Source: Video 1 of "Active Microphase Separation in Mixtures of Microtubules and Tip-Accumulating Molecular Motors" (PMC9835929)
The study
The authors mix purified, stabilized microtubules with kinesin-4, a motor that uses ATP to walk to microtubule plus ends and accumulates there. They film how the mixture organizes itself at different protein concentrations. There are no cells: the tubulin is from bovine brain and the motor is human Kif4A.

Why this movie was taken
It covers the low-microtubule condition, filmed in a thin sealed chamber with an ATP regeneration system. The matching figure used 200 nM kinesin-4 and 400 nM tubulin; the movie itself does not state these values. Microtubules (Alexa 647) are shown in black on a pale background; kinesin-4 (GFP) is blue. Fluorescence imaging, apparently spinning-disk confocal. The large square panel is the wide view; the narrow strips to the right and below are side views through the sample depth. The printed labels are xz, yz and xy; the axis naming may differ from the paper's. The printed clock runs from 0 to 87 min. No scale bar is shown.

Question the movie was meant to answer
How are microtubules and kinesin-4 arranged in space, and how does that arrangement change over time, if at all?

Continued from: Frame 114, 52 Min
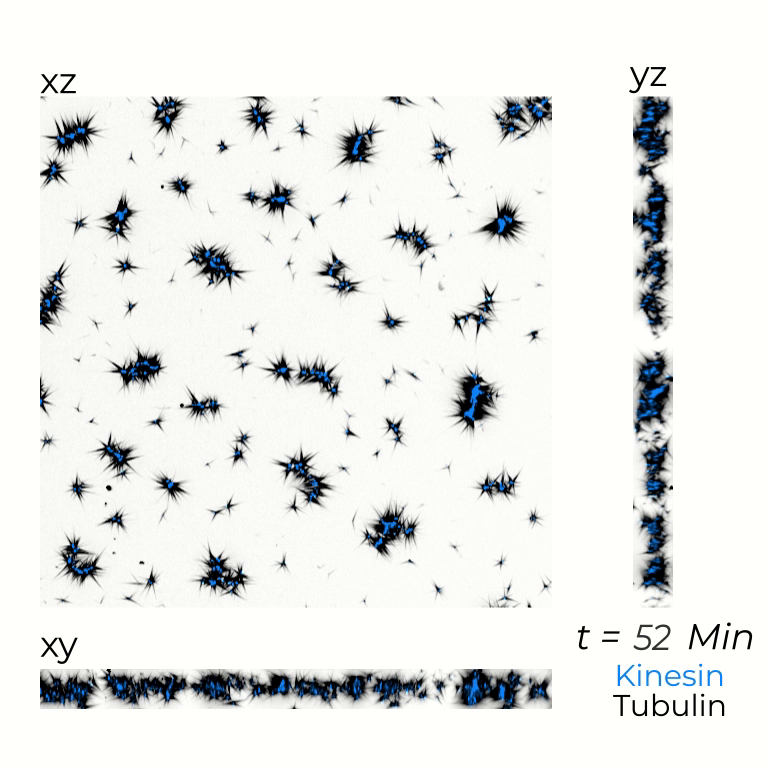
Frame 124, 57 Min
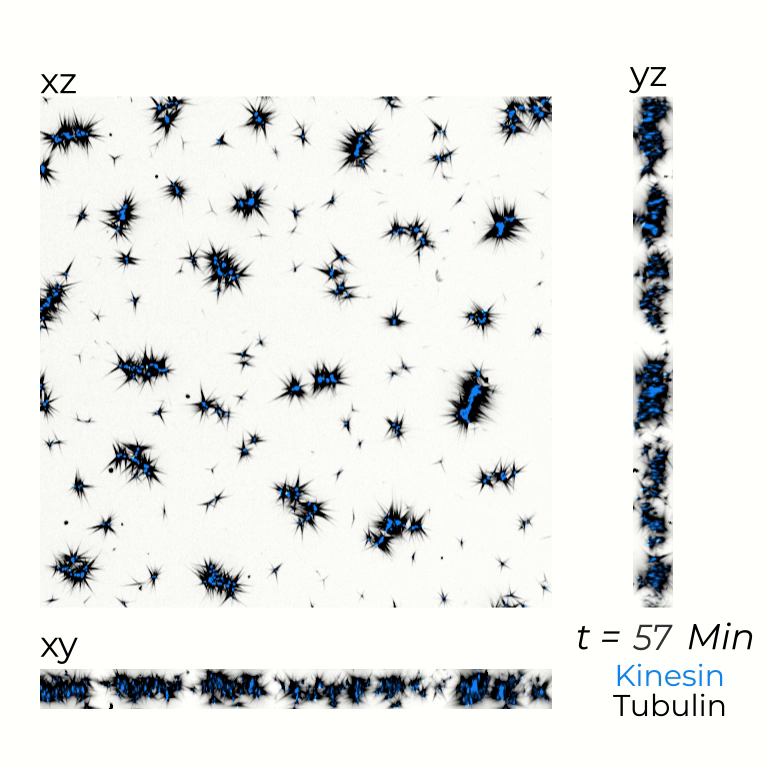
Motor contraction is still closing open links quickly, although few loose filaments remain between the asters. The chain near the right edge stays stretched until about 56 min, then collapses within roughly a minute into one compact aster, so its opening was reversible. At lower left, two asters stay apart for several minutes, then close from about 55 min and join by 57 min with separate kinesin-4 cores. Probably, pulling rises sharply once motor-dense tips reach enough of the neighbour's arms. The lower-left arc also closes into a rounded cluster.

Contraction can also weaken links. The lower end of the mid-field row draws into a compact hub while a clear gap remains to its left partner, so cohesion within a hub probably exceeds that of the thin bridge. A small aster near the top separates into two, and the cluster on the left lengthens into a row.

The largest aster keeps its continuous kinesin-4 strip, now tilted, with arms along both sides. This persistence again fits a layered core of plus ends.

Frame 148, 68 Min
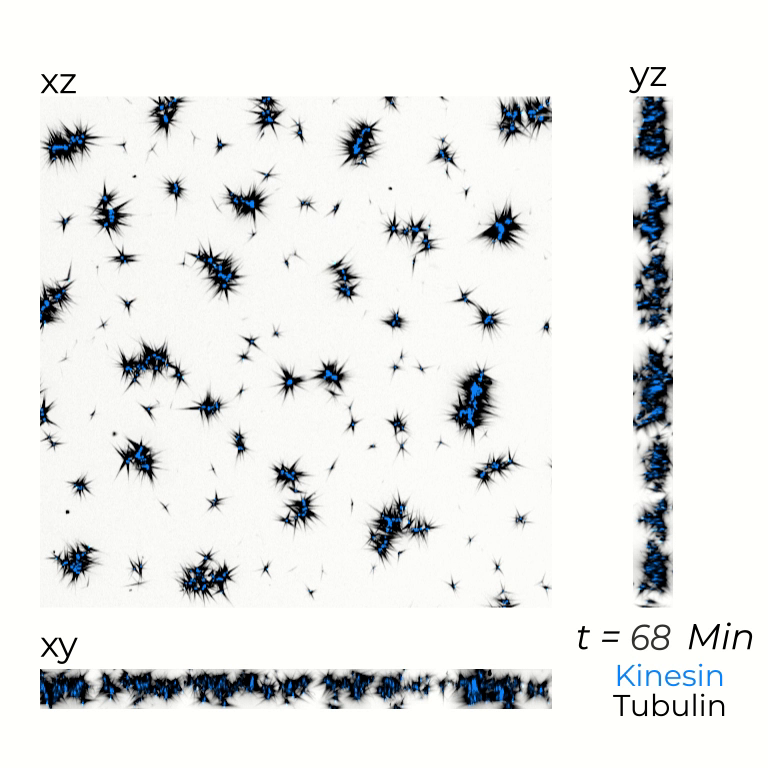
Capture and contraction continue at close range, but more links now hold or loosen without closing. At lower left, a small aster stays apart until about 65 min, stretches along its arms toward a larger neighbour, and is absorbed by 68 min. A loose chain left of mid-field contracts into one aster. The separated pair near the top rejoins by about 59 min, parts again near 62 min and closes by 63 min, so a single link can open and shut within a few minutes.

Larger assemblies open. The cluster at the bottom edge spreads from about 63 min into an arc of separate kinesin-4 cores, while the two hubs below mid-field draw apart, leaving a thin link. The chain near the right edge that had just collapsed lets a small aster out again from about 58 min, and the two stay joined by a thin bridge. Probably, contraction within each hub outcompetes weak cohesion between plus-end pools, though turning in depth could contribute.

The mid-field pair keeps a microtubule bridge but barely approaches, so linking alone does not ensure closure; too few tips may engage. The largest aster's strip lengthens further, and one end breaks up into a cluster of separate cores, so that layer is still being remodelled.

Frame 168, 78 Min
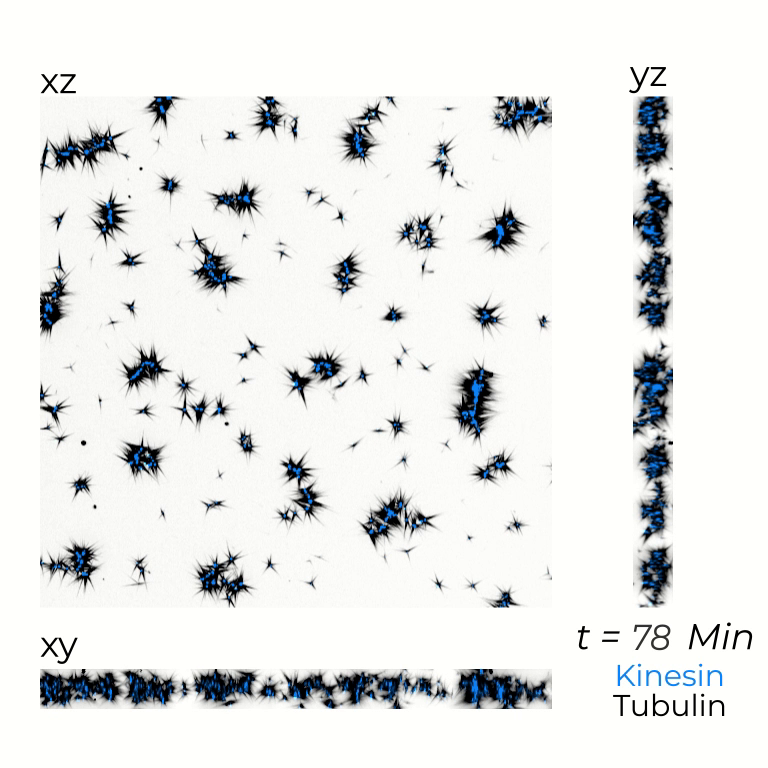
Established links are still doing work at 78 min, so the network has not arrested. The mid-field pair, whose bridge seemed ineffective, slowly closes until the arms touch while the kinesin-4 cores stay separate; that link was slow, not stalled. The small aster that had pulled out near the right edge lingers on its bridge until about 76 min, then is drawn back in by 77 min. The two hubs below mid-field also move closer, while the lower one sheds a small aster from its far end. Probably, few motor-dense tips engage in these sparse links, which limits the pull.

Contraction also strips material off. Left of mid-field, the row pulls into a compact cluster while its small right-hand partner separates. The aster just beyond that partner then loosens into several tiny asters by 78 min, perhaps because its plus-end pools cohere weakly.

The upper-left aster steadily lengthens into a two-hubbed row, and the chain toward the upper right opens into a ring of cores. The largest aster's kinesin-4 strip grows longer still and stays nearly continuous along most of its length, but one end remains a patch of separate cores.

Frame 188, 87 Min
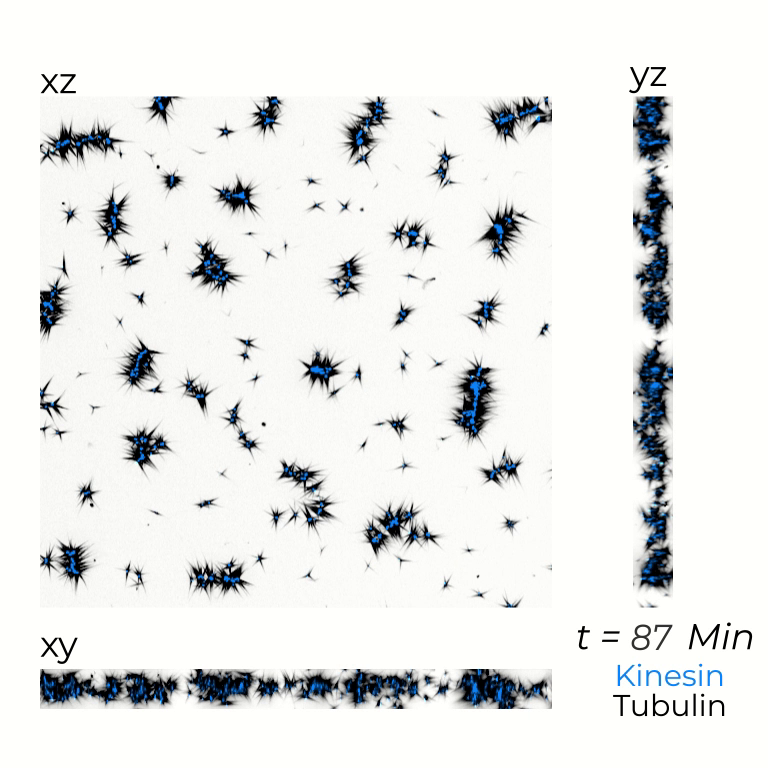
Microtubule asters are still merging and re-sorting when the movie ends, so this dilute mixture reaches no fixed arrangement. The slow mid-field pair joins by about 80 min, then gathers its plus ends into one compact, elongated kinesin-4 core by about 85 min, so even a weak-looking link can end in core fusion. To its left, the loosened tiny asters regroup with different partners: some collapse into one small aster near 82 min, while another links to the aster below. Probably, each is pulled toward whichever neighbour's arms its motor-dense tips reach first.

Lines remain a common product. The bottom-edge cluster straightens into a row of cores by 84 min, the upper-left row persists, and the upper-right ring closes into a short row. The two hubs below mid-field briefly form a nearly continuous curve, then loosen. By the end about two thirds of the sizeable assemblies are clearly longer than wide.

The largest aster keeps its kinesin-4 strip with arms along both sides and a patch of separate cores at one end, and motors span much of the depth there. This fits a small sheet of plus ends, though polarity is unlabelled. Separate, often elongated asters remain, without a network spanning the field.

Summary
Kinesin-4 uses ATP to walk to microtubule plus ends and accumulates there. Its motor-dense tips probably slide along neighbouring filaments, as seen for kinesin-4 alone on single filaments (PMC6200392), and so gather plus ends into kinesin-rich cores with minus ends outward; polarity itself is unlabelled. At 0 min, small asters and bundles already stand among many loose filaments. By 6 to 10 min, capture and local contraction have cleared most of the loose filaments and left about 30 sizeable, mostly rounded asters around compact cores.

After that the number of sizeable assemblies hardly changes: captures continue, but splitting and the growth of small asters roughly balance them. What changes is their form. From about 14 min, gathering outpaces core fusion. Bridged neighbours draw together, often slowly and then abruptly, and many form rows. Distinct kinesin-4 cores per assembly rise from under two at 10 min to about four from 52 min, and clearly elongated assemblies from about a quarter to about two thirds at the end. The largest aster has two lobes from about 19 min, joins them into a strip by about 38 to 44 min, and ends with a strip about three times as long as its core at 14 min. Smaller assemblies repeatedly open, split and re-close.

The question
Kinesin-4 occupies the cores and microtubules splay outward, in separate assemblies suspended in the chamber. This arrangement changes throughout: scattered filaments and small asters (0 min) become rounded asters (10 min), then mixed asters, arcs and rows (30 and 52 min), then mostly elongated assemblies with linear or multiple kinesin-4 cores (87 min). In depth, the cores begin in a thin zone near mid-depth, about a quarter of the imaged depth at 10 min, and spread to about half of it by 30 min. No network spans the field.

The movie answers clearly that the two components separate in space and keep remodelling. It answers only partly what the final structure is: merging was unfinished at 87 min, polarity is not shown, and the side views suggest, but do not prove, that strips are sheets seen edge-on.

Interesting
1. The largest aster changes from one dominant core (14 min) to a strip (44 to 87 min). A point may hold only so many plus ends before crowded arms favour a layer. Another movie of the study (Video 5) labels monolayers and bilayers, so this mixture of components can form sheets. Moderately sure. Test: polarity-marked microtubules, high-resolution 3D imaging, and varied filament length.

2. Bridged asters often linger, then close within a minute or two (42 to 44 and 55 to 57 min); one small aster stayed on its bridge for nearly 20 minutes before being drawn in at 77 min. Pulling may grow as more motor-dense tips reach the neighbour's arms. Moderately sure of the pattern, less of the cause, since drift or unseen links could contribute. Test: track hub separation against bridge intensity, cut bridges with a laser, and vary ATP.

3. Most late assemblies hold several kinesin-4 cores that do not fuse, and they open and re-close. Single filaments stop sliding when their kinesin-4-dense tips collide (PMC6200392), so crowded cores may resist merging; weak cohesion, filament damage, changing motor activity or turning in depth may also contribute. Low confidence. Test: full 3D tracking, reduced light exposure, fresh ATP, and photobleaching recovery of kinesin-4 in cores.

